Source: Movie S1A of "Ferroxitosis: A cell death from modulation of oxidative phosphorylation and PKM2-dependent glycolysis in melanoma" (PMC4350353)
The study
The authors treat cultured human melanoma cells with menadione, a redox-cycling vitamin K metabolite, and test how it affects cell viability, mitochondrial function and energy metabolism.

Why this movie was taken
It belongs to a set of four live-cell movies of mitochondrial membrane potential: two melanoma lines (MEL526 and MEL103), each with vehicle or menadione. From the file order this is probably MEL526 cells with vehicle (the control), but no label in the frames confirms this, so line and treatment are not certain. Cells were pretreated for one hour with vehicle or menadione, then imaged for two hours in the presence of TMRM. Red is TMRM, a dye that accumulates in mitochondria according to their membrane potential; loss of potential would be expected to lower the mitochondrial signal. Single panel, one field of cells, 41 frames. The frame interval is not stated (about 3 min if the file spans the full two hours). No clock or scale bar is visible.

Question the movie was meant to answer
Does the mitochondrial TMRM signal of these cells change over the imaging period, and how, for comparison between vehicle and menadione?

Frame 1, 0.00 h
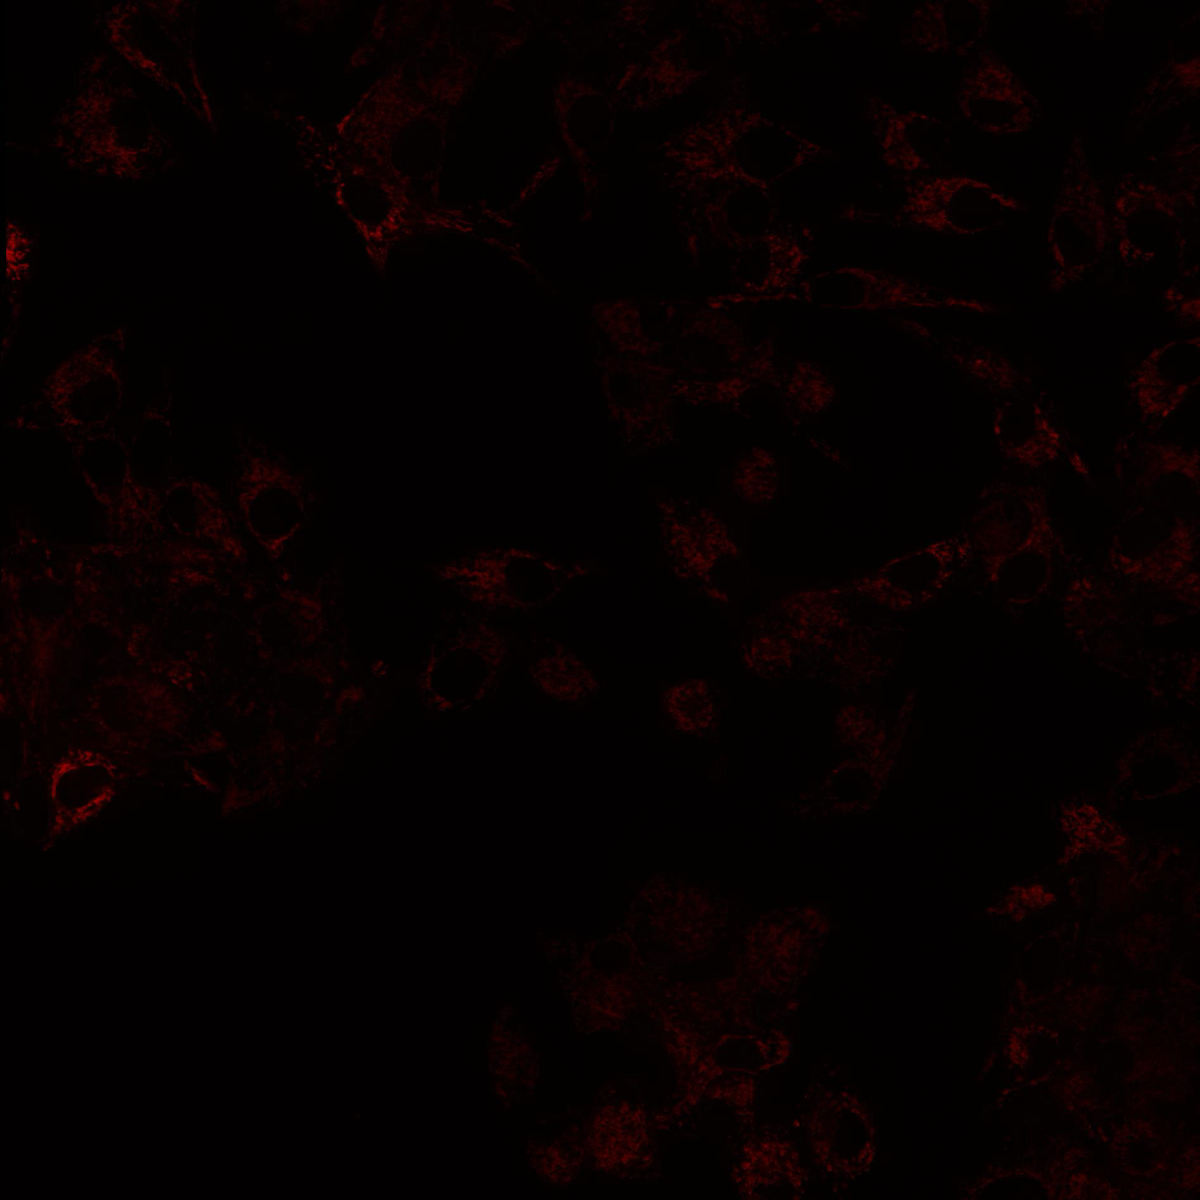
These melanoma cells are holding a voltage across their inner mitochondrial membranes, and TMRM reports it. The respiratory chain normally pumps protons out of the matrix, and ATP synthase lets them back in to make ATP. The resulting negative matrix draws in the cationic dye, so dye retention follows the balance between pumping and proton return. Menadione can upset that balance: it is known to take electrons from cellular reductases and pass them to oxygen, producing superoxide and draining reducing power. The movie asks whether the potential holds or falls over two hours; this field is probably the vehicle control, though unconfirmed.

At the start, the mitochondria are polarized enough to concentrate dye. They crowd around unlabelled nuclei as threads and grains and extend into the processes of elongated cells, with little diffuse dye elsewhere in the sharper cells. Signal varies between neighbours: one cell at the edge of the left-hand cluster is much brighter than the cells packed beside it. That may reflect differences in potential or mitochondrial mass, but also how much of each cell lies in the focal plane. Overall signal is modest, and because TMRM is present during imaging, loading may be incomplete, so this frame is a baseline rather than evidence of low potential.

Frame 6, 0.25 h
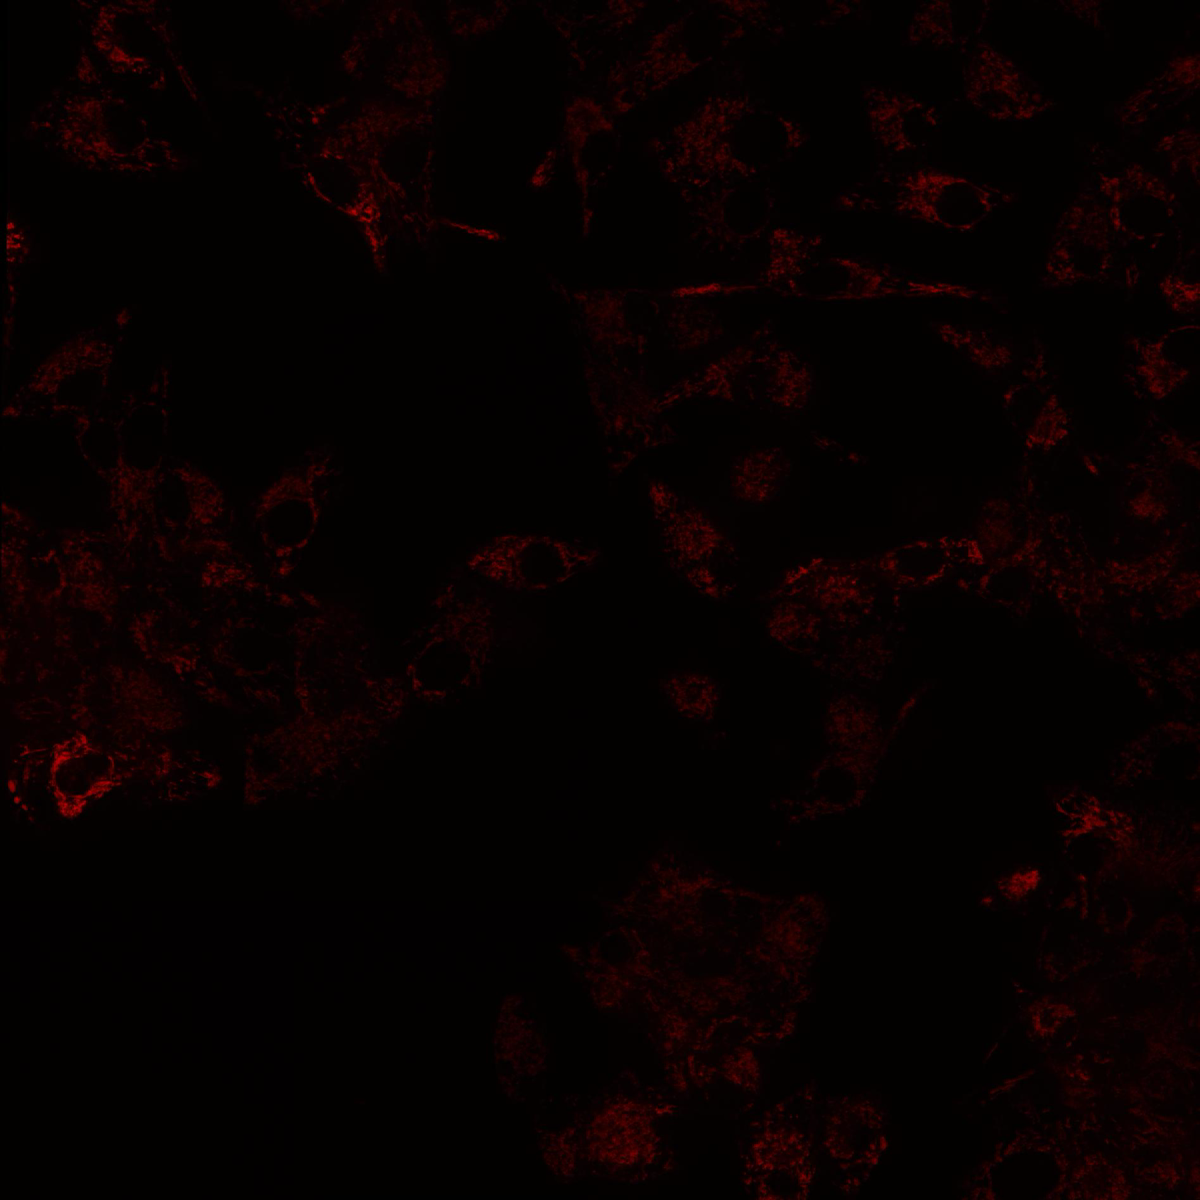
The mitochondria are holding their potential, with no sign of depolarization in this first quarter hour. TMRM stays concentrated in perinuclear threads and grains, nuclei remain dark, and no general shift of dye into the cytoplasm appears. Signal creeps up by about 5% until 0.20 h, then jumps by about a quarter between 0.20 and 0.25 h, when mitochondria in the elongated cells' processes also look sharper and the whole field shifts slightly. Dye still equilibrating fits the slow creep; a step shared by so many cells fits a change of focus or recording, so I would not read it as hyperpolarization.

The isolated spindle-shaped cell beside the left cluster stays put until 0.20 h; at the step its trailing end draws in and its body lies farther from the cluster, probably real movement, though refocusing may exaggerate it. The small rounded cell below it slides toward its larger neighbour and blurs out within about ten minutes, leaving a soft moving glow. Blurring with movement suggests it rose out of the focal plane rather than lost its potential.

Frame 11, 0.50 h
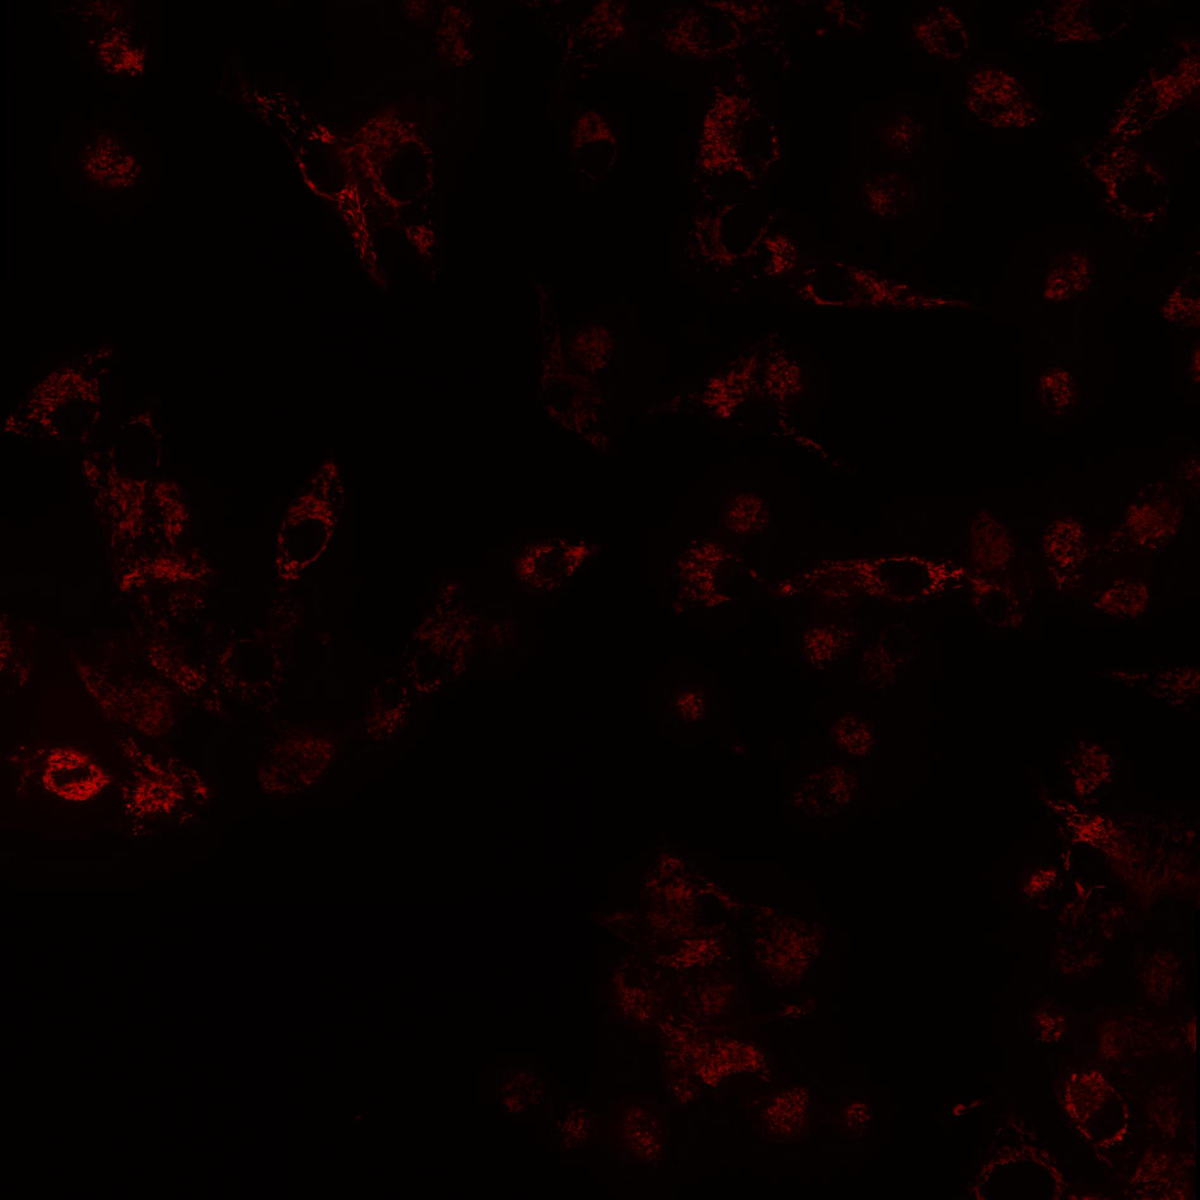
The mitochondria stay polarized, but the cells now appear more compact, either because they are retracting or because the optical section lies higher in them. Between 0.25 and 0.30 h, mitochondria vanish from many thin margins and processes at once, and gaps open between neighbours. A step this abrupt and shared could be a focus shift away from the substrate. Yet a companion field, probably the same line with menadione, compacts over the same minutes, with cells there drawing in over several frames, so a disturbance common to the session may have made cells contract in both. Over the following minutes many cells remain rounded patches, and in the bright cell at the edge of the left cluster, mitochondria close in over much of the dark nuclear area; some cells stay elongated.

Total TMRM falls by about a quarter to 0.35 h as fewer mitochondria lie in the plane, while those still in view do not dim; it then climbs to 0.50 h, still in discrete grains and threads. That argues against widespread depolarization. Continued dye loading or mitochondrial crowding could explain the rise without a higher potential.

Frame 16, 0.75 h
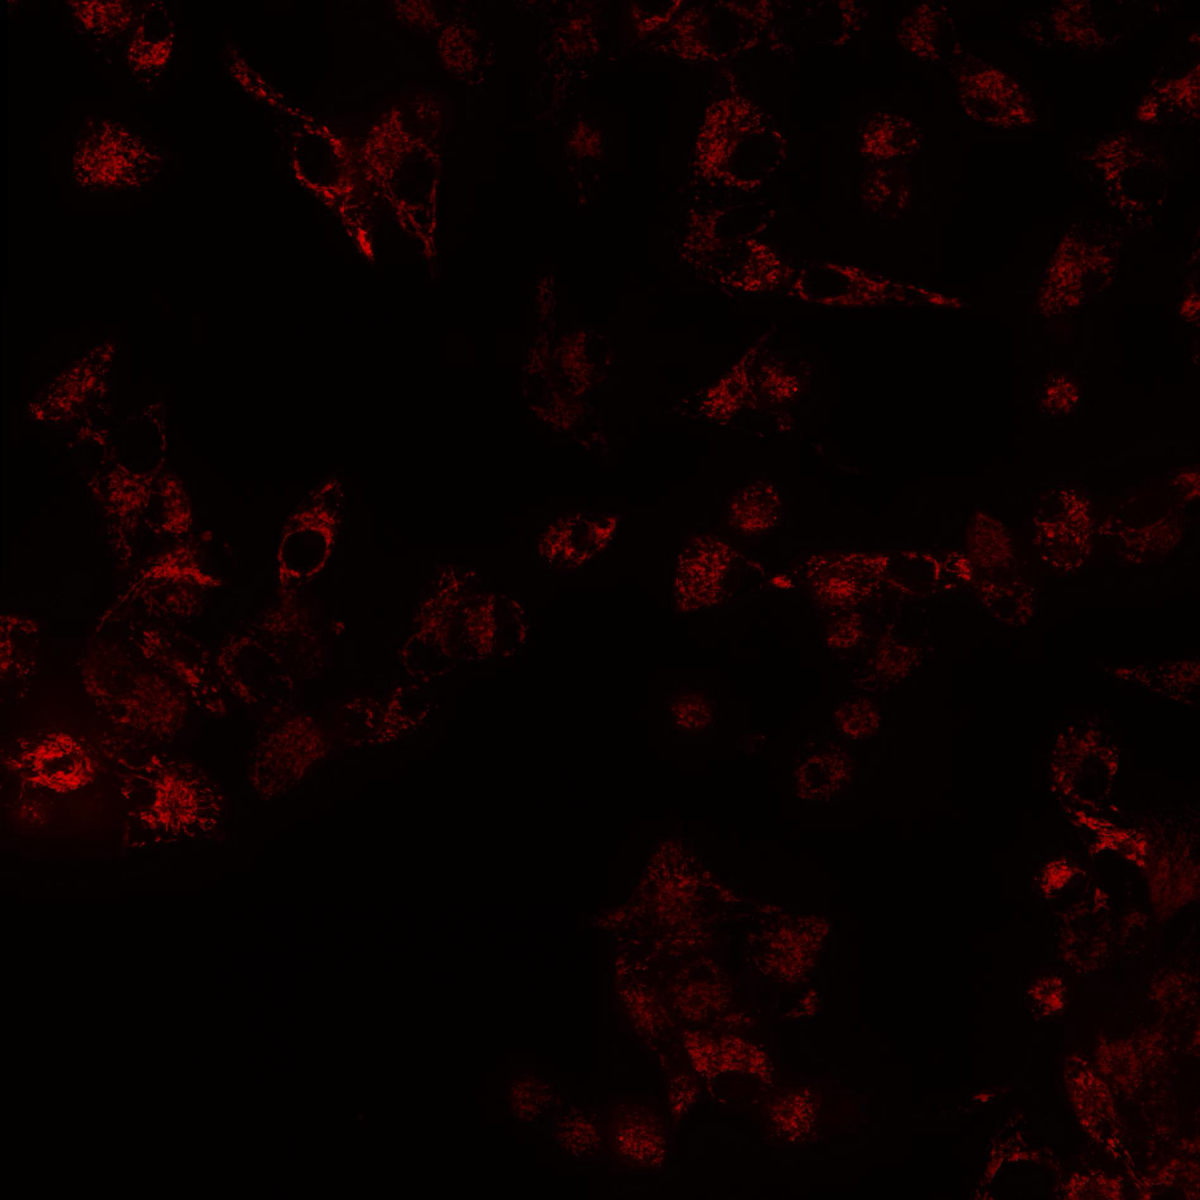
The mitochondria remain polarized and take up or retain more TMRM, while many cells broaden again. The signal climbs by about 45% across most of the field, still in separate threads and grains with dark nuclei, so there is no sign of widespread depolarization. Slow dye loading could produce this shared rise without any increase in potential.

The cells' compaction was not a lasting collapse: several rounded patches widen, and mitochondria in the cell beside the brightest one fan outward as radiating threads. Mitochondria are normally carried along microtubules, so respreading cells could redistribute them this way, though slow focus drift toward the substrate would also reveal more of the network.

Some changes are individual. The brightest cell's ring becomes lopsided and extends to one side, and the isolated spindle cell moves on from the left cluster by about half its own length. Where the small rounded cell had blurred out, the glow sharpens into a cell with bright mitochondria packed beside a dark nucleus by 0.70 h. It is probably the same cell returning to the plane, still polarized, so its earlier fading was not lasting depolarization.

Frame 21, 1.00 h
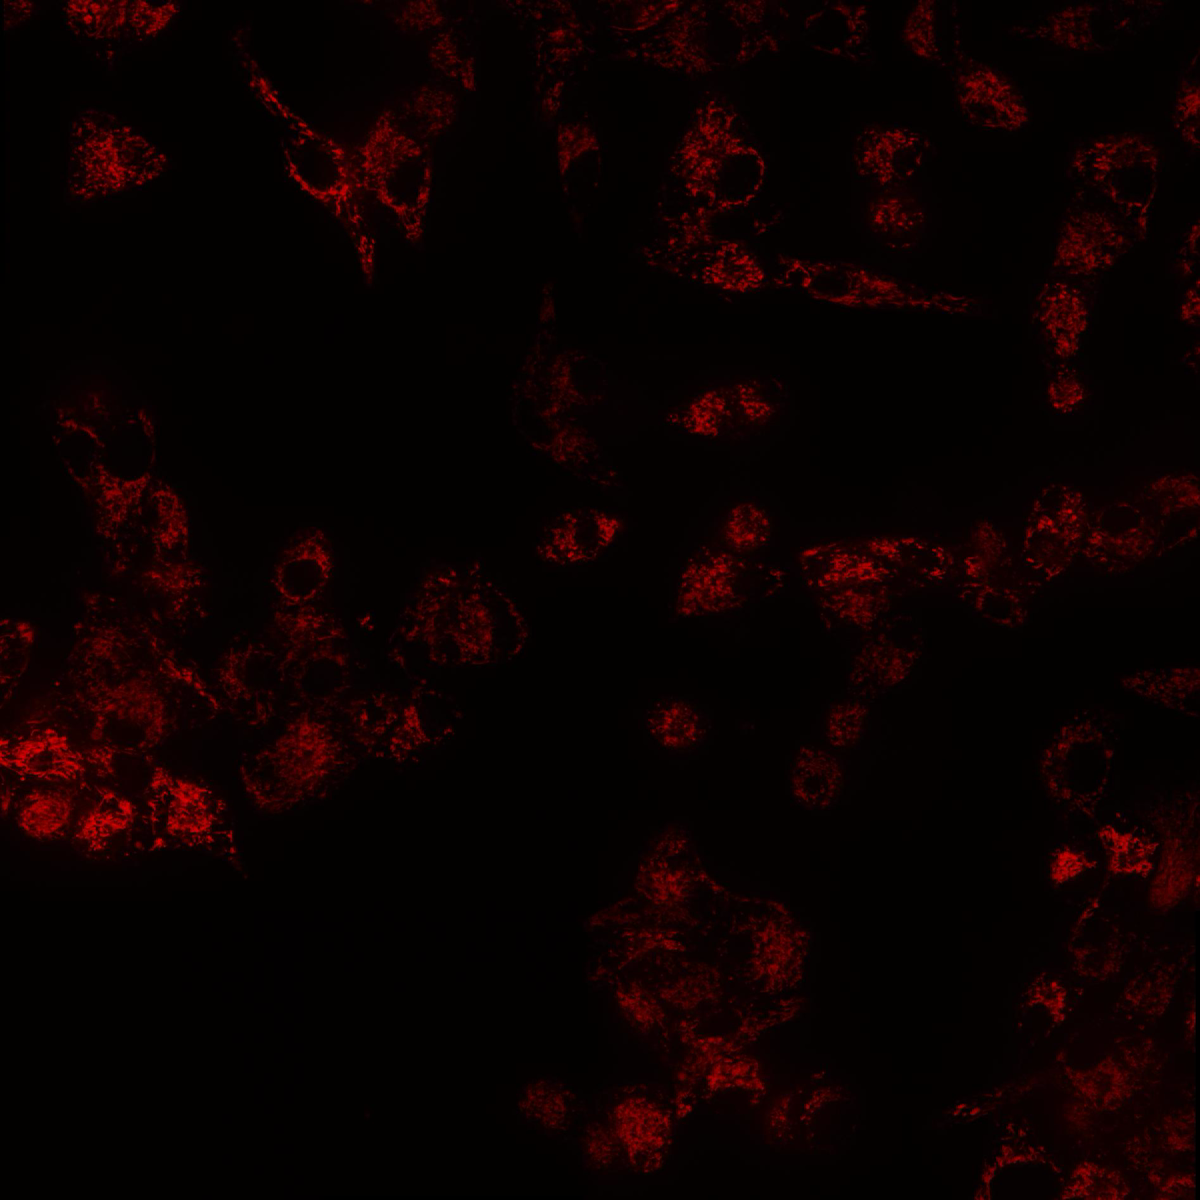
The mitochondria stay polarized through the first hour: TMRM rises by about a quarter and remains in threads and grains around dark nuclei. Continuing dye loading could account for this, so it need not mean a higher potential.

The clearest gain is local. Beside the brightest cell, a faint patch becomes a bright, rounded mitochondrial mass by about 0.85 h, and a second fills the gap next to it by 0.90 h. The diffuse glow there at 0.75 h suggests strongly stained cells already lay outside the focal plane, so they probably settled or spread into it rather than polarizing suddenly. Recent daughter cells are possible, but no division is visible.

Other cells retract. A spindle-shaped cell on the left cluster's inner edge withdraws its outer process and settles against the cells beneath it, while the isolated spindle cell beyond it stays in place. The wedge-shaped cell at the cluster's far tip draws inward and almost fades out while its neighbours keep their signal, perhaps slipping out of plane, though local depolarization remains possible. These opposing changes favour individual cell motility over focus drift alone.

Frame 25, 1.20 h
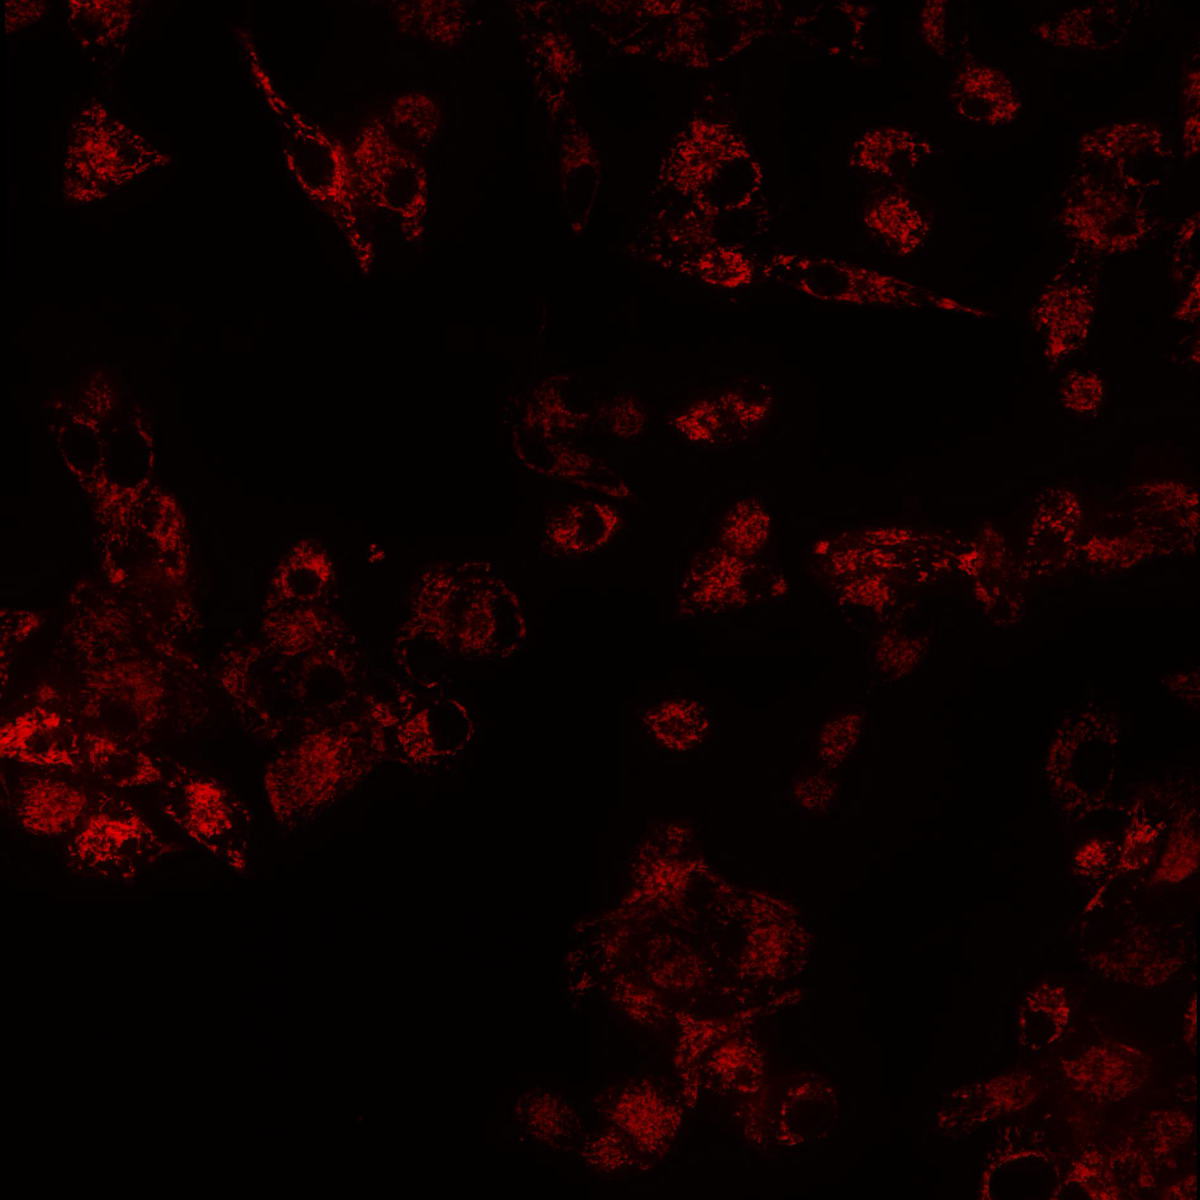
The mitochondria stay polarized while the cells keep changing shape. TMRM remains in threads and grains around dark nuclei and still rises, but by only about a tenth since 1.00 h. This slowing suggests that dye loading is nearing balance, so differences between cells now stand out more.

In the bright group at the left cluster's edge, the original brightest, ring-shaped cell moves toward the field's edge. Its former neighbour, the cell whose mitochondria fanned out earlier, narrows into a tapered shape, and a dark gap separates it from the next cell along by about 1.10 h. That next cell's compact mitochondrial mass spreads toward the free edge, as expected of a cell respreading, while the rounded mass beside it broadens and dims. At the cluster's opposite end, a cell's mitochondria crowd on one side of its nucleus and a thin rim closes around the other.

At the cluster's far tip, grains reappear at 1.20 h where the wedge-shaped cell had faded, so it probably left the plane and returned. Elsewhere, the lower cell of an upper pair brightens and a small isolated cell fades, probably local shifts in shape or height, though small differences in potential cannot be excluded.

